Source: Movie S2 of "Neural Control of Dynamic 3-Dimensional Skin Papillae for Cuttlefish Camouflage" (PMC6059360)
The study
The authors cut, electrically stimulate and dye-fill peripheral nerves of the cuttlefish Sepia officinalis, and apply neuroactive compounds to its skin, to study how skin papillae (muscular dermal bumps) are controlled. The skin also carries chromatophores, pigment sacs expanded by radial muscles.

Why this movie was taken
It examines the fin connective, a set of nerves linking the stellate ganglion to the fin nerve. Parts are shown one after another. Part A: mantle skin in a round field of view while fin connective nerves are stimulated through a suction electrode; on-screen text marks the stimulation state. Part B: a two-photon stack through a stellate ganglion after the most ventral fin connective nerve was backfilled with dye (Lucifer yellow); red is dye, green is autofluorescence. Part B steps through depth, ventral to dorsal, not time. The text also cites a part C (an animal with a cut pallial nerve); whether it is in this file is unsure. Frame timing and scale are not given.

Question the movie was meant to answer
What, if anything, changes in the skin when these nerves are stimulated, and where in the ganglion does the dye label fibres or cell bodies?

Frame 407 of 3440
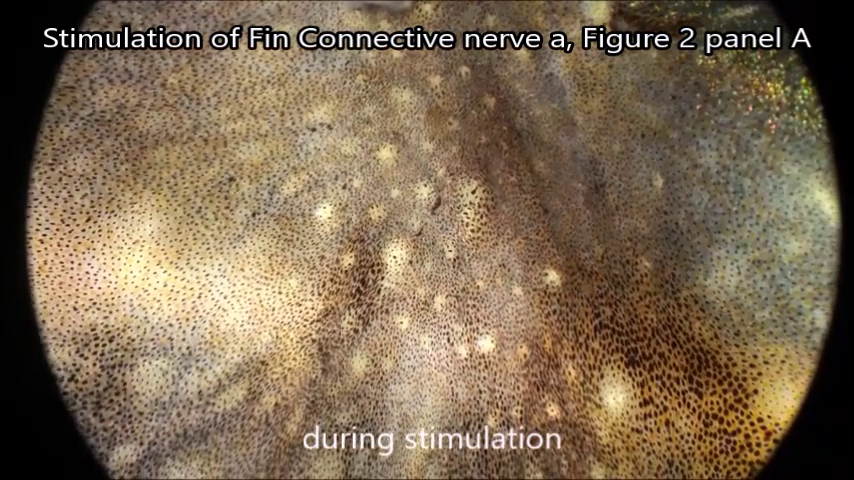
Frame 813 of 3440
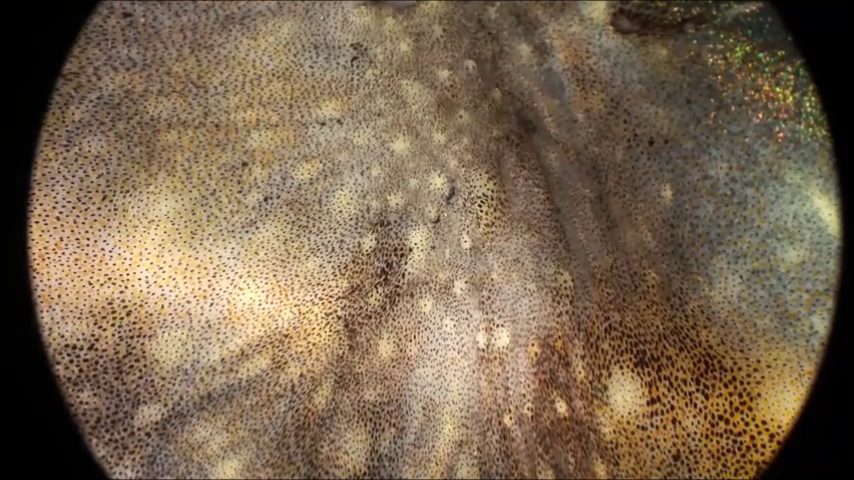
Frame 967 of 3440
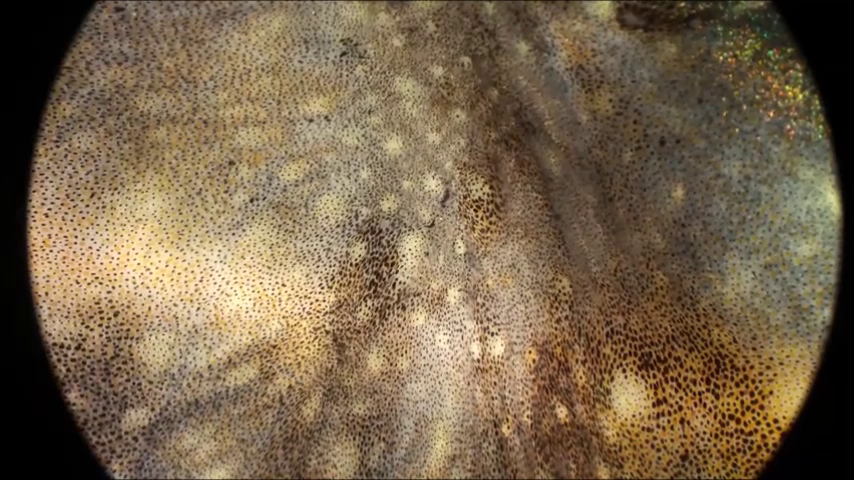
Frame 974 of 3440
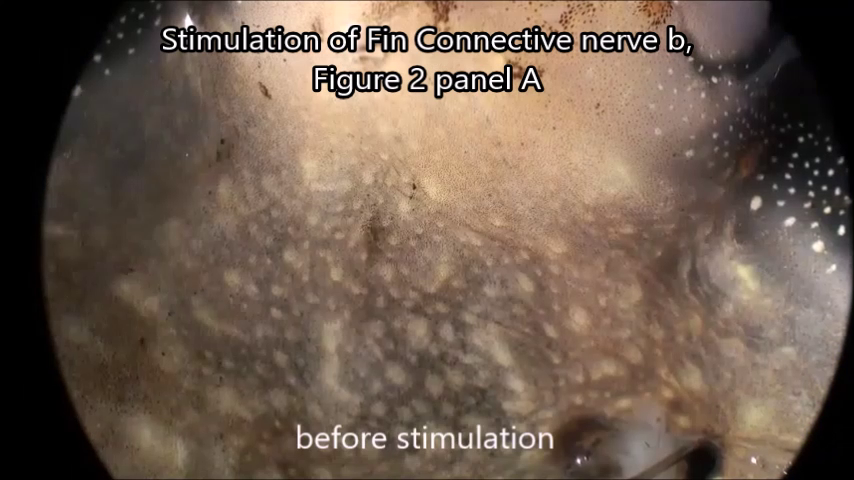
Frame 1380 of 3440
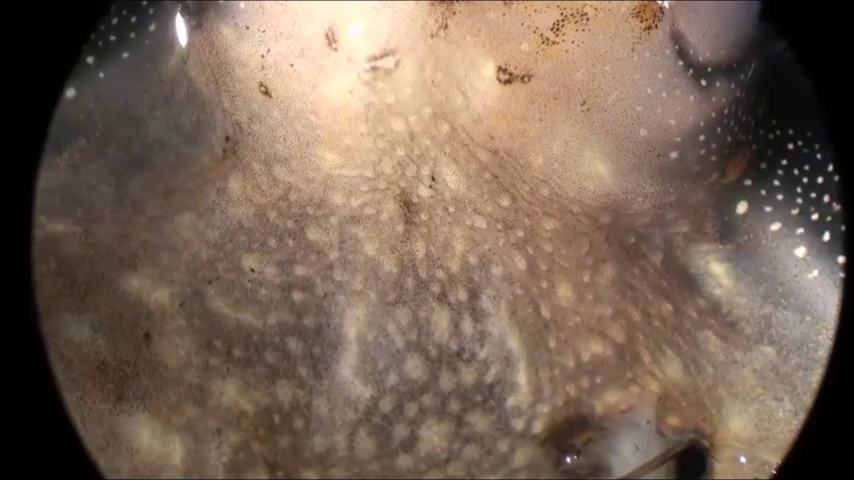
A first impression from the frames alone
Nerves a and b may raise the same papilla. Seen: in the nerve a trial an oval studded bump sits beside two small dark crescent marks, with a dark patch diagonally on the other side and oblique furrows beyond the bump. The nerve b trial, at lower magnification, shows the same arrangement: two dark specks, a diffuse patch that becomes a studded oval, a dark patch diagonally opposite and oblique folds toward the fin. The relative spacing looks roughly preserved at about half scale. Inference: these may be the same skin landmarks, so two fin connective nerves would converge on one papilla and one contraction field instead of each having its own patch. Current spread to a neighbouring nerve, or a repeated body-pattern layout, could also explain it. Note 5 treated the views as different.

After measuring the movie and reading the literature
Two skin nerves may act on one spot
Clips of two different nerves being stimulated in cuttlefish skin look by eye like the same spot and bump, which would fit the overlapping nerve areas the authors drew, but an automatic match that could recognise the spot within one clip did not confirm it between the two.

Cuttlefish raise skin bumps, papillae, with muscles commanded from the stellate ganglion through a bundle of nerves, the fin connective. The movie stimulates nerve a, then nerve b. The first reader suspected both clips show one bump, so that two nerves would reach one papilla.

The test that matters most came out against the match. A computer search for the pattern of spots found the right place in 5 of 6 difficult controls within a clip, but between the two clips in only 2 of 16 frame pairs, with scores no better than mirrored or turned decoys. Four earlier searches were also inconclusive. The two clips differ in light, zoom and bunching, and the one control with large deformation failed too, so this does not rule the match out.

By eye the resemblance is strong. Dark specks, a studded oval, a dark patch and a pale streak, 5 of 5 landmarks, fit a plain shrink of 0.425 with 2 degrees of rotation and errors under 3 pixels. The streak, not used by the first reader, is predicted within about 11 pixels by one fit and 25 by another; its tilt agrees in 2 of 4 frames. I now put the same site at about 72%.

In 2 of 2 trials the skin contracts and the oval becomes distinct. Under nerve a it emerges at onset. Under nerve b nearby landmarks draw together and a pale patch becomes a compact oval, diffuse again by frame 1417. But the oval hardly moves relative to the specks under b, and the whole field streams toward a fold. Height could not be measured. The bump may be pulled rather than commanded. Current spread is less likely because cut nerve ends lay inside the electrode, but no trial with the other nerve cut is shown.

The source paper already draws the areas of nerves a and b overlapping in Figure 2A, beside photographs that both contain the look-alike group. Its text says topographic, n=2. Figure S2, now viewed, concerns other nerves, including two fascicles with opposite effects on a papilla. Overlapping motor units are known for chromatophores. None of three other movies repeats the test.

What is seen is one look-alike bump in one clip per nerve. What is untested is whether it is the same bump, and whether both nerves supply it. If real, overlap is already drawn; convergence on one papilla stands near one in four.

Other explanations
1. Different site, animal or side with a similar layout (about 28%). For: automatic match between clips no better than decoys; dense pale spots make chance matches easy. Against: odd dark specks, oval, dark patch and streak agree together without a flip.
2. Passive pull, given the same site (about 40%): neighbouring or sub-dermal muscle deforms the papilla. For: under b the field streams toward an oblique fold, speck-oval distance barely changes and bright area shrinks modestly; the paper describes skin bunching. Against: the oval becomes discrete and studded, then diffuse. Not excluded.
3. Current spread to the neighbouring nerve (about 15%). For: 5 or 50 V, no check shown. Against: cut nerve ends lay several millimetres inside a suction electrode; responses reported as topographic.
4. Lingering contraction. For: furrows and small chromatophores precede b stimulation; partial expression for minutes after stimulation over 30 s is reported. It cannot alone explain change beginning near the b caption.

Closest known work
PMC6059360 (opened; the source) is nearest: same experiment; Figure 2A already draws overlapping a and b territories, and Figure S2F/Movie S4 reports two fascicles of one dermal nerve acting oppositely on a papilla. Left as new: only that one named bump, about 72% likely to be the same, changes with both fin connective nerves; convergence on it is untested.
PMC13345625 (opened, passages): single chromatophores have about four independent motor components and overlapping motor units, and it cites older evidence of polyneuronal innervation. Different effector; motor neurons in the brain.
PMC12303566 (abstract opening only): CHROMAS tracking pipeline. Gonzalez-Bellido et al. 2014 (cited by the source) was not found and not read.

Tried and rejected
Blind registration, five ways: RANSAC, full NCC, finer and landmark-masked NCC, spot constellation, calibrated constellation with hard controls and three decoys. None reliably found the landmark site between clips; the last works within a clip (5 of 6). The apparent 6 of 16 in a check was rejected because the search window was centred on the site; off-centre it fell to 2 of 16. First NCC run gave no output. Flow-tracked streak position rejected for drift (a check vs 35). A strong shrinkage of the oval under nerve b is not supported.

